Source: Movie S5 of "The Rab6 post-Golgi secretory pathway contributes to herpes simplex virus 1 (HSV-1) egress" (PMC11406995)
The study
The authors use live-cell fluorescence microscopy to follow HSV-1 particles in cultured cells late in infection, and ask which cellular trafficking routes they take to leave the cell.

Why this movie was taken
It belongs to the experiments on individual virus release events. Cells were transduced with a non-replicating adenovirus vector expressing mCherry-Rab6a (red; a marker of Golgi and post-Golgi secretory vesicles) and infected with HSV-1 IH01, whose envelope glycoprotein M carries pHluorin (green). pHluorin is dim in acidic compartments and bright at the neutral pH outside the cell. TIRF microscopy, which mainly excites fluorescence at or near the plasma membrane, began 6 hours after infection. Single two-colour panel, 101 frames; no printed clock or scale bar, and frame interval not given. The cell type is unsure: the figure legend says Vero (monkey kidney), the text says PK15 (pig kidney).

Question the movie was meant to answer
Where and when does green viral signal change, and how, if at all, does it relate in space and time to the red Rab6a signal?

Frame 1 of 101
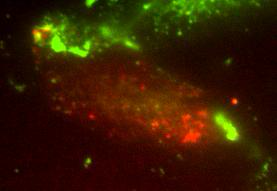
An infected cell is exporting new HSV-1 particles, and two reporters track the last step. From other work, capsids acquire their final envelope by budding into cytoplasmic membranes derived from the Golgi or endosomes. This leaves each virion inside a carrier vesicle, which must reach and fuse with the plasma membrane. Rab6a normally marks Golgi-derived secretory carriers and helps move them along microtubules to docking sites at the cell cortex. If virions use these carriers, Rab6a should arrive with a dim particle, and gM-pHluorin should brighten abruptly at that spot when fusion neutralises the acidic lumen.

At this point, export seems to be already under way. The elongated cell holds diffuse mCherry-Rab6a plus discrete puncta near its basal membrane, densest in a cluster toward one end. Just beyond that cluster lies an intense gM-pHluorin patch, with more patches at the opposite end, where some Rab6a overlaps. These are probably accumulated released virions or surface gM at neutral pH. Faint gM spots dot the cell's underside, and isolated spots outside it may be shed particles stuck to the glass. A neighbouring cell has abundant gM but little visible Rab6a, perhaps because it was poorly transduced. A single frame cannot show fusion, and proximity alone does not establish a shared carrier.

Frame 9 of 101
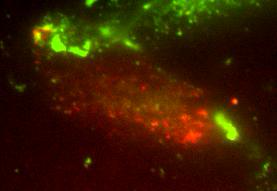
The cell keeps moving Rab6a carriers along its basal cortex, but no virus release is evident in this interval. One Rab6a punctum near the cell's lower margin travels toward the large Rab6a cluster, quickly at first, then more slowly as it fades into the dimmer puncta along its path. This steady, one-way shift suggests motor-driven transport along a microtubule rather than diffusion. The fading probably means the carrier rises out of the thin TIRF layer, although loss of Rab6a or fusion is possible. No abrupt gM-pHluorin brightening accompanies it, so nothing indicates that this carrier released a virion.

Another Rab6a punctum, mid-cell, stays in place with only flickering intensity, as if tethered or paused at the cortex. The cluster's puncta rearrange modestly, while the large gM patches at both ends hold their shape. Their stability fits virions or surface gM already exposed to neutral pH, with little detectable addition so far.

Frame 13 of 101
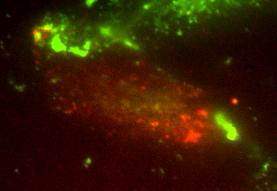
The cell keeps turning over Rab6a carriers at its basal cortex, still with no detectable virus release. One Rab6a punctum beside the large cluster dims sharply just after the previous frame and stays weak, while its neighbours on either side, including the bright one nearer mid-cell, hold their positions. Such a selective loss argues against general bleaching or focus drift. The carrier probably moved deeper, beyond the TIRF layer, though it could also have fused or shed its Rab6a. No gM-pHluorin flash appears there, so even if it fused, nothing indicates that it delivered a virion. Rab6a also carries ordinary secretory cargo, so many carriers may hold no virus.

The mid-cell Rab6a punctum remains in place, strengthening the idea that it is tethered or paused. The gM spots under the cell and the large gM patches are essentially unchanged, consistent with persistent gM rather than a new fusion event.

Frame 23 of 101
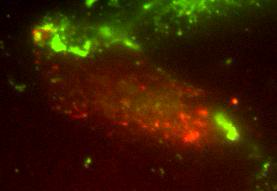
The cell brings new Rab6a carriers into its basal cortex, mostly along the lower margin away from the large cluster, but shows no convincing virus release. One carrier becomes visible there about midway through the interval, persists, and looks elongated by the current frame. Nearer the opposite end, faint Rab6a puncta give way to a brighter, streak-like group along the same edge, and another small punctum appears closer to the gM patches.

Their appearance probably reflects carriers moving along or descending into the TIRF layer. The elongated shapes, lying roughly parallel to the cell edge, could be tubular carriers, known for Rab6 in other cells, or vesicles blurred by movement along microtubules.

The bright Rab6a punctum beside the cluster holds its place for most of the interval, then looks smaller, perhaps having lost or remodelled membrane. None of these sites gains an abrupt, lasting gM-pHluorin signal, so arrival of Rab6a at the cortex does not by itself signify virion release.

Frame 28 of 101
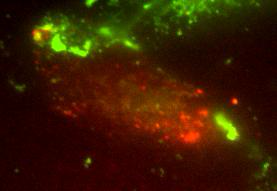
The cell keeps sending Rab6a carriers along its basal edges, still without a detectable virus release. On the margin opposite the large cluster, a faint, spread-out Rab6a signal gathers into a compact, bright punctum that moves toward the cell's tip and nearly stops by the last two frames. It has probably descended toward the membrane and paused there, perhaps tethering before fusion, although a tubule pulling into a rounder shape could look similar.

Along the lower margin, the previously elongated carrier becomes more compact and advances steadily toward the large cluster. Nearer the far end of the same margin, the streak-like group shifts the other way and becomes less prominent. Such opposing movements fit microtubule motors working in both directions, or tracks of mixed polarity.

The newly bright punctum gains no gM-pHluorin signal, and the gM spots and patches persist. If it carries a virion, its lumen has probably not yet opened to neutral medium; it may equally hold only host cargo.

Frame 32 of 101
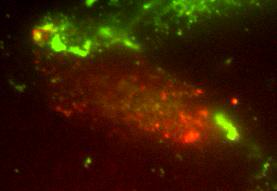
The cell continues to deliver and withdraw Rab6a carriers at its basal cortex, with no resolvable virus release. A new Rab6a punctum emerges in the inner part of the cell, between the paused carrier on the margin opposite the cluster and the central gM spots. It is faint at first, then brightens over about three frames while moving little. That gradual gain in place suggests a carrier descending into the TIRF layer, or several small ones converging, rather than one sweeping in along the membrane.

The lower-margin carrier that had been advancing toward the cluster is briefly bright and compact, then weakens and stretches toward its neighbour, and is barely distinguishable by the end. It may have moved deeper or been drawn into a thin tubule; fusion remains possible, but no gM-pHluorin flash supports viral delivery.

The carrier on the opposite margin holds its place, strengthening the case for tethering, yet gains no gM signal. Residence at the cortex alone has therefore not led to detectable virion exposure.

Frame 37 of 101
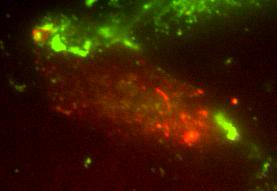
The cell now shows a Rab6a-bearing tubule at its basal cortex, still with no detectable virus release. The inner Rab6a punctum that had just appeared lengthens slightly at first, then within one more frame becomes a long, curved tubule. It reaches both toward the large cluster and away from it, then stays almost in place, with its end away from the cluster brightening. Because this shape persists over several frames, motion blur is unlikely. The membrane was probably pulled out by motors along a curved microtubule, or an existing tubule settled into the TIRF layer; the near-simultaneous appearance along its length leaves both open. The earlier punctum may therefore have been only part of this tubule, rather than a separate vesicle or several converging.

At the lower margin, another Rab6a punctum gains a short extension by the current frame. Neither structure acquires an abrupt gM-pHluorin signal, so the tubule could carry ordinary secretory membrane, and nothing shows it holds a virion.

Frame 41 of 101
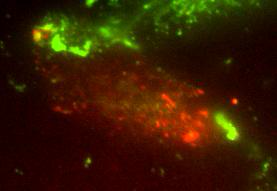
The cell remodels its Rab6a tubule at the basal cortex, without a convincing virus release. The thin tail reaching toward the large cluster fades over the first three frames, leaving a shorter, straighter rod. The rod's far end moves steadily toward the cluster as the membrane thickens. The tubule has probably retracted while being drawn along its track, though the tail may have pinched off or risen out of the TIRF layer.

Nearby at the lower margin, the short Rab6a extension breaks within one frame into a separate punctum below and material beside the older punctum, which then reshapes. This fits fission, known for Golgi-derived tubules, but a dimmed connection could look the same.

Farther inside the cell, a gM-bearing particle travels through these frames. It shifts several spot-widths away from the lower margin and slows until it has almost stopped. Its gM is already visible while it moves, so this looks like arrival rather than fusion in place: a carrier whose lumen is not fully acidic, or a particle gliding along the outside of the membrane. It is as faint as some free gM particles outside the cell and no richer in Rab6a signal than those, so a Rab6a coat is unproven. The remodelling Rab6a structures gain no lasting gM-pHluorin signal.

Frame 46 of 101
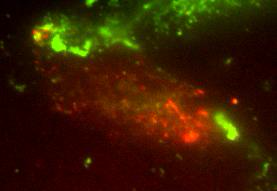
The cell may be exposing new gM at its far end, where Rab6a and gM already overlapped. Just after the previous frame, a compact gM-pHluorin spot brightens there within a single frame, raises the local gM signal by about a third, and stays in place for the rest of the interval. Rab6a does not rise with it and falls slightly over the next two frames. In this virus, exocytosis appears as just such a sudden gM rise that then stays compact and mostly immobile (PMC10883806), so a virion may have opened to neutral medium beside Rab6a membrane. A particle landing on an already crowded site could look similar.

Meanwhile the cell draws its Rab6a tubule toward the large cluster. The rod's leading end advances and by now meets Rab6a material at the cluster's edge, while the trailing end follows more slowly, so the membrane thins and lengthens. This fits motor pulling at the front of a tubule along a microtubule; contact with the cluster does not establish fusion. The trailing end looks hooked, perhaps a short branch or a separate carrier.

At the lower margin, a compact spot with both gM and Rab6a signal stands out in the current frame, but one frame is too little to call release. The inner gM particle has stopped and stays put, and the opposite-margin carrier remains paused without gM.

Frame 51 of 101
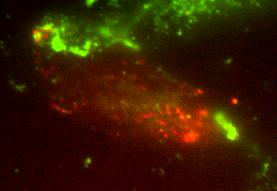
The cell may now be opening a virus-bearing carrier to neutral medium within the Rab6a cluster, the strongest candidate so far. In the current frame, a compact gM-pHluorin spot appears abruptly among Rab6a membranes, close to where the tubule's leading end met the cluster. A one-frame rise fits fusion neutralising the lumen better than slow descent into the TIRF layer, but a carrier arriving quickly could look similar; the signal must persist.

The tubule's hook first separates as a short piece beside the main rod, favouring a branch or adjacent carrier, and the rod then becomes patchier, probably by fission or uneven TIRF depth. The earlier lower-margin gM/Rab6a spot loses its distinct gM signal within about two frames, which weakens the case for release there.

Near the gM patches at the opposite end, another gM spot brightens about midway and persists for three frames without evident Rab6a. It may be an exposed virion, possibly from the neighbouring cell, or a particle moving along the surface.

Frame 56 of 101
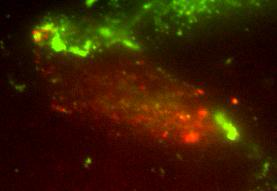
The cell holds the newly exposed gM inside the Rab6a cluster, which strengthens the case for virion release there. The compact gM-pHluorin spot persists in every frame of this interval and barely moves, as expected if a virion were exposed to neutral medium but still attached to the cell surface. A carrier passing briefly through the TIRF layer is now less likely, although one that arrived and docked with an already neutral lumen remains possible. Rab6a membrane stays immediately beside the spot and becomes more compact. It could be remnant carrier membrane or a separate docked carrier.

Around this site, many Rab6a puncta on the inner side of the cluster, along with the patchy tubule, fade into a hazier signal over the first few frames. Carriers have probably moved deeper or dispersed, and some Rab6a may have returned to the cytosol. The steady gM patches argue against general focus loss. These fading carriers leave no new lasting gM spots, so most probably did not release virus.

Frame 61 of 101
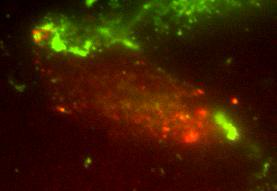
The cell may be opening another virus-bearing carrier, this time on the lower margin at the end away from the large cluster. A Rab6a streak lies there, unchanged at first, then shortens and gathers toward one point. One frame before the current one, a compact spot with gM-pHluorin signal brightens abruptly within it, doubling the local gM, and it is still there now. The size of this one-frame rise nearly matches that of the spot that appeared in the cluster, as expected if each exposes about the same amount of gM. Appearance on a carrier already at the cortex fits fusion neutralising a virion's lumen, with Rab6a membrane still attached. However, Rab6a brightens too, so a carrier condensing or settling closer to the membrane could also explain it; two frames cannot decide.

In the cluster, the earlier gM spot stays in place, consistent with a virion retained at the surface. Rab6a puncta re-form around it and at the nearby lower margin in the last two frames, suggesting renewed carrier arrival after the earlier dispersal. These bring no clear new gM signal. A faint mid-cell spot with mixed signal vanishes within about two frames, more like a passing carrier than release.

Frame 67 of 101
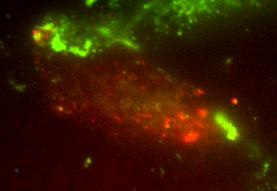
The cell keeps gM exposed at its candidate release sites while Rab6a declines at two of them. On the lower margin away from the cluster, the Rab6a streak draws into a round spot around the gM, and its Rab6a signal then falls by about a third by now, while gM does not fall at all. Because gM outlasts the Rab6a, a carrier merely settling closer to the membrane becomes less likely. A virion probably opened to neutral medium and stayed attached while Rab6a detached or its membrane dispersed, although the carrier could have arrived already neutral. In pseudorabies virus, a relative, mCherry-Rab signal likewise falls after viral glycoprotein carriers fuse (PMC4959669).

In the cluster, the earlier gM spot stays fixed, dimming slowly, while the Rab6a directly at it almost disappears and a Rab6a structure remains only to one side. This again fits a retained virion whose carrier membrane has left.

Nearby, a branched Rab6a punctum reshapes within about two frames into a short rod with a brighter lower end, and faint Rab6a streaks form along the margin. These look like tubular carriers remodelling or arriving. The rod's bright end appears slightly mixed with gM, but shows no abrupt lasting gM rise, so a further release is not supported.

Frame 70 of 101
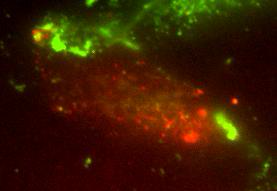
The cell reshapes Rab6a membrane beside the cluster into a branched form, while gM stays exposed at its candidate release sites. The short Rab6a rod tilts and widens over the first two frames, then opens into a Y with its brightest point still at the lower end. Motors pulling on different tracks could draw out such branches, but a second tubule arriving alongside would look the same. The slightly mixed signal at its bright end does not rise, so this remodelling is not accompanied by detectable virion exposure.

Within the cluster, the gM spot holds its place as the adjoining Rab6a narrows into a thinner, uneven shape. Their differing behaviour suggests a retained virion beside a still-active membrane carrier. At the lower-margin site, gM persists undiminished while its Rab6a falls to under half of its peak, further supporting exposure.

Small Rab6a puncta become clearer in the inner cell, probably carriers entering the TIRF layer, without gM. Beside the far-end patches, the gM particle that brightened earlier is still present and still bright. Since it first appeared it has crept down along the patch edge, so it is probably an exposed particle held loosely at the cell surface; whether it was released there or drifted in cannot be told.

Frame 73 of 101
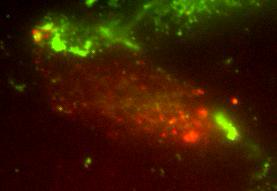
The cell breaks up its branched Rab6a membrane, and part of it becomes a compact carrier that may contain virus. The Y is still joined one frame into the interval. By the next frame its inner arm stands apart as a faint piece, while the other arm shortens around the bright lower end and is a small oval by now. This fits fission of a tubule followed by rounding up, though a second tubule that had only overlapped it could also have slid away.

The oval's mixed gM/Rab6a signal becomes somewhat more distinct over the last two frames. Since it sharpens along with the shrinking membrane, concentration of existing gM is as likely as a neutralising lumen, so release here remains only a possibility.

Just below, a new Rab6a punctum appears within one frame and then stays put, probably a carrier that descended and docked, without detectable gM. The earlier candidate sites, in the cluster, on the lower margin and at the far end, keep their gM spots, consistent with retained virions.

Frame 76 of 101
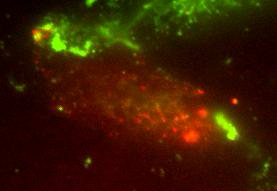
The cell exposes a second portion of gM at the lower-margin site away from the cluster. In the current frame, the gM-pHluorin spot there brightens by half again within one frame, without moving. The rise is about as large as the one that first created the spot, which points to a second virion opening at the same place rather than slow accumulation. In Vero cells, HSV-1 virions leave one at a time at preferred sites (PMC10883806). No comparable Rab6a rise accompanies it: Rab6a had already fallen far below its earlier peak. The second particle may have come in a carrier with little Rab6a, or have shared the first carrier; a free particle landing on the spot is another possibility, and persistence is not yet shown.

Elsewhere, the cell withdraws or disperses the compact carrier left by the Y's break-up. The oval shrinks and rounds up within one frame, then dims while shifting toward the Rab6a membrane beside the cluster's retained gM spot. It leaves no lasting gM behind, which weakens the case that it released virus; it probably moved deeper or joined that group.

Farther inside, faint Rab6a signal becomes a set of curved strands and puncta, probably a tubular network settling into the TIRF layer. It brings no abrupt gM rise. The cluster's gM spot persists, still fitting a retained virion.

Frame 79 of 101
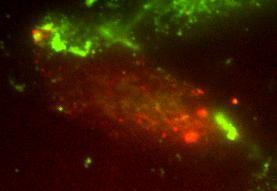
The cell keeps remodelling Rab6a membranes without a new detectable virus release. On the margin opposite the cluster, the paused carrier stretches along the cell edge and by now has a bright outer part and a fainter inner part. Motors may be drawing a tubule from it, perhaps toward fission, but a second carrier arriving alongside would look the same. It still gains no gM-pHluorin signal.

The inner curved strands dim in these frames but do not vanish, so the network is probably thinning or lifting slightly while part of it stays near the membrane. Beside the cluster's gM spot, Rab6a narrows into a thin rod, while a punctum just below, at the lower margin, brightens in the current frame, also without gM.

Outside the cell, a gM spot appears for two frames and vanishes, probably a shed particle drifting through the TIRF layer. It shows why brief gM signals are weak evidence for fusion. The lower-margin gM spot away from the cluster remains fixed and keeps its newly gained brightness, so its second rise is lasting and fits a second retained virion.

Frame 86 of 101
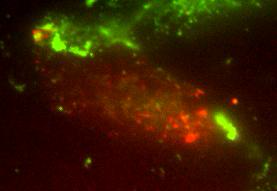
The cell assembles a straight Rab6a tubule just inside the cluster and then refills the cluster with carriers, without a new detectable virus release. The inner Rab6a strands align into a thin, straight streak, clearest about midway, which then shortens but remains by now. Motors probably stretched membrane along a microtubule before it partly retracted or rose out of the TIRF layer.

Beside it, the rod and punctum in the cluster blur into irregular clumps, then resolve over the last two frames into several compact puncta. Tubule fission or newly descending carriers would both fit. The stretched carrier on the opposite margin becomes forked in the last two frames, through branching or a second carrier alongside.

None of these structures gains a lasting gM-pHluorin signal. The gM spot on the lower margin away from the cluster stays fixed, still consistent with retained virions.

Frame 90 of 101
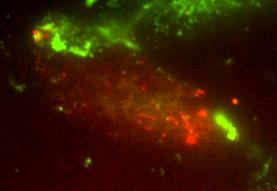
The cell links Rab6a membranes inside the cluster into one tubule-like structure, while a small carrier bearing both gM and Rab6a travels nearby. The separate upper puncta and the large lower punctum become bridged over about two frames, and by now form a continuous rod ending in a bright bulb. Motors probably pulled a tubule out of the bulb, or neighbouring carriers aligned along one track; true membrane continuity cannot be resolved. Mixed gM signal stays near the rod's upper end, without an abrupt rise.

Just inside the cluster, the small mixed spot sharpens within one frame, then shifts steadily inward, ending beside neighbouring Rab6a puncta. Its shared movement over several frames supports gM and Rab6a riding on one carrier, possibly with a virion whose lumen is not fully acidic. Because it keeps moving and its gM does not flash, this looks more like transport than release, although a mobile surface particle remains possible.

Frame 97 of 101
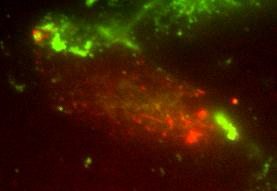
The cell pulls its Rab6a tubule apart beside the cluster, again without a new detectable virus release. The rod linking the upper puncta to the bright lower bulb holds for two frames, then shortens and thickens at its lower end. By two frames before the current one, the link is gone and the bulb is broader. The tubule probably broke or detached and its membrane recoiled into the bulb, although a middle section rising out of the TIRF layer is possible. The gM signal at the rod's former upper end stays put, supporting a retained virion separate from the moving Rab6a membrane.

The small gM/Rab6a carrier stops travelling inward and packs against a neighbouring Rab6a punctum, where its gM becomes less distinct. With no lasting flash, this favours docking or clustering over release.

Farther inside, thin Rab6a strands lengthen, probably as new tubules. The gM spot on the lower margin away from the cluster persists, still fitting an exposed virion.

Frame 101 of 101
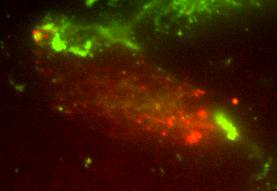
The cell ends the movie still remodelling Rab6a membranes, with no new detectable virus release. The broad bulb left by the broken tubule draws in its irregular edges over these frames and is now a smoother oval. This fits recoiled membrane rounding up, although tightly packed carriers could look similar. Between the bulb and the adjacent gM patch, hazy Rab6a signal strengthens in the first two frames and then stays, probably from carriers or thin tubules just above the membrane. The inner strands barely move, so they may be held along microtubules.

The gM spots in the cluster and on the lower margin away from it persist, still fitting retained virions. Across the movie, three sites gained gM within one frame and kept it: the far-end overlap with Rab6a, the cluster, and the lower margin, which gained it twice. All four rises occurred at or beside Rab6a membrane and were of similar size, as single-particle exposures should be. Rab6a then declined at the cluster and lower-margin spots while gM remained. This supports a spatial and temporal link, but does not prove that Rab6a drives exit; the second lower-margin rise came when little Rab6a was left. Most Rab6a carriers came and went without exposing gM, probably carrying host cargo.

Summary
HSV-1 particles enveloped inside the cell travel in vesicles that must fuse with the plasma membrane. Fusion should brighten gM-pHluorin by neutralising the vesicle lumen. Throughout the movie, Rab6a carriers appeared, paused, stretched into tubules and vanished at the basal cortex, probably pulled by microtubule motors. Clear examples are the tubule of frames 34–51 and the branched membrane that broke up at frames 70–73. Most carriers exposed no lasting gM.

Three sites did, in four one-frame rises of similar size. At the far end, where Rab6a and gM already overlapped, gM rose by about a third at frame 42. In the Rab6a cluster, a gM spot appeared at frame 51. On the lower margin at the far end, a Rab6a streak already at the cortex gained a gM spot at frame 60, and that spot stepped up again at frame 76. gM stayed at all three sites to frame 101, though the cluster spot faded by about half. The large gM patches were present from frame 1 and largely kept their shape, so most surface gM had accumulated earlier. Because the frame interval is unknown, these times cannot be converted to seconds.

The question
Partly answered. The clearest gM change is on the lower margin. Rab6a is there from about frame 29, gathers into a spot, and gM doubles in one frame at 60. Rab6a then falls to under half by frame 70 while gM does not. Rab6a therefore precedes gM exposure, overlaps it, then declines. The second rise there, at frame 76, comes with little Rab6a left and no matching Rab6a increase. The cluster spot also arises beside Rab6a, which nearly disappears from it by frames 64–75, but crowded membranes make chance overlap likelier. The far-end rise shows no Rab6a increase and lies in a crowded patch, so it is the weakest.

Sudden gM rises that stay compact and mostly immobile are how HSV-1 exocytosis looks in other work (PMC10883806), and Rab6a accompanies virion exocytosis in pseudorabies virus (PMC4959669). Here, rises at three sites, with no pH control or capsid marker, support an association. They cannot prove fusion, tell virions from capsid-free light particles, or show that Rab6a is required. Rab6a arrival alone does not predict exposure.

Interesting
1. The lower-margin site gained gM twice, in nearly equal steps 16 frames apart, and the main Rab6a cluster lies beside a large gM patch throughout. Virions may leave one by one at preferred exits and stay stuck there. Confidence: moderate for the steps, low for the cause. Test: map many release events against the cortical docking protein ELKS and focal adhesions, then deplete ELKS.

2. A small gM spot in the inner cell did not flash in place: it travelled in from about frame 36, stopped by frame 42 and stayed to frame 101. Another gM particle crept along the edge of the far-end patches from frame 49. They could be carriers with a poorly acidified lumen or exposed particles moving on the surface, so lasting gM alone does not mark a release. Confidence: high for the movement, low for which. Test: add a capsid tag and a second carrier marker such as Rab11, image faster, and briefly acidify the medium to show which gM is exposed.

3. Between the two cells, a compact gM patch dims and lengthens into a strand-like shape by frames 76–101, within a faint gM web already present earlier. A gM-bearing protrusion may be reshaping, perhaps aiding cell-to-cell spread, or simply settling onto the glass. Confidence: moderate for reshaping, low for function. Test: label membrane and actin, and image with an actin inhibitor.

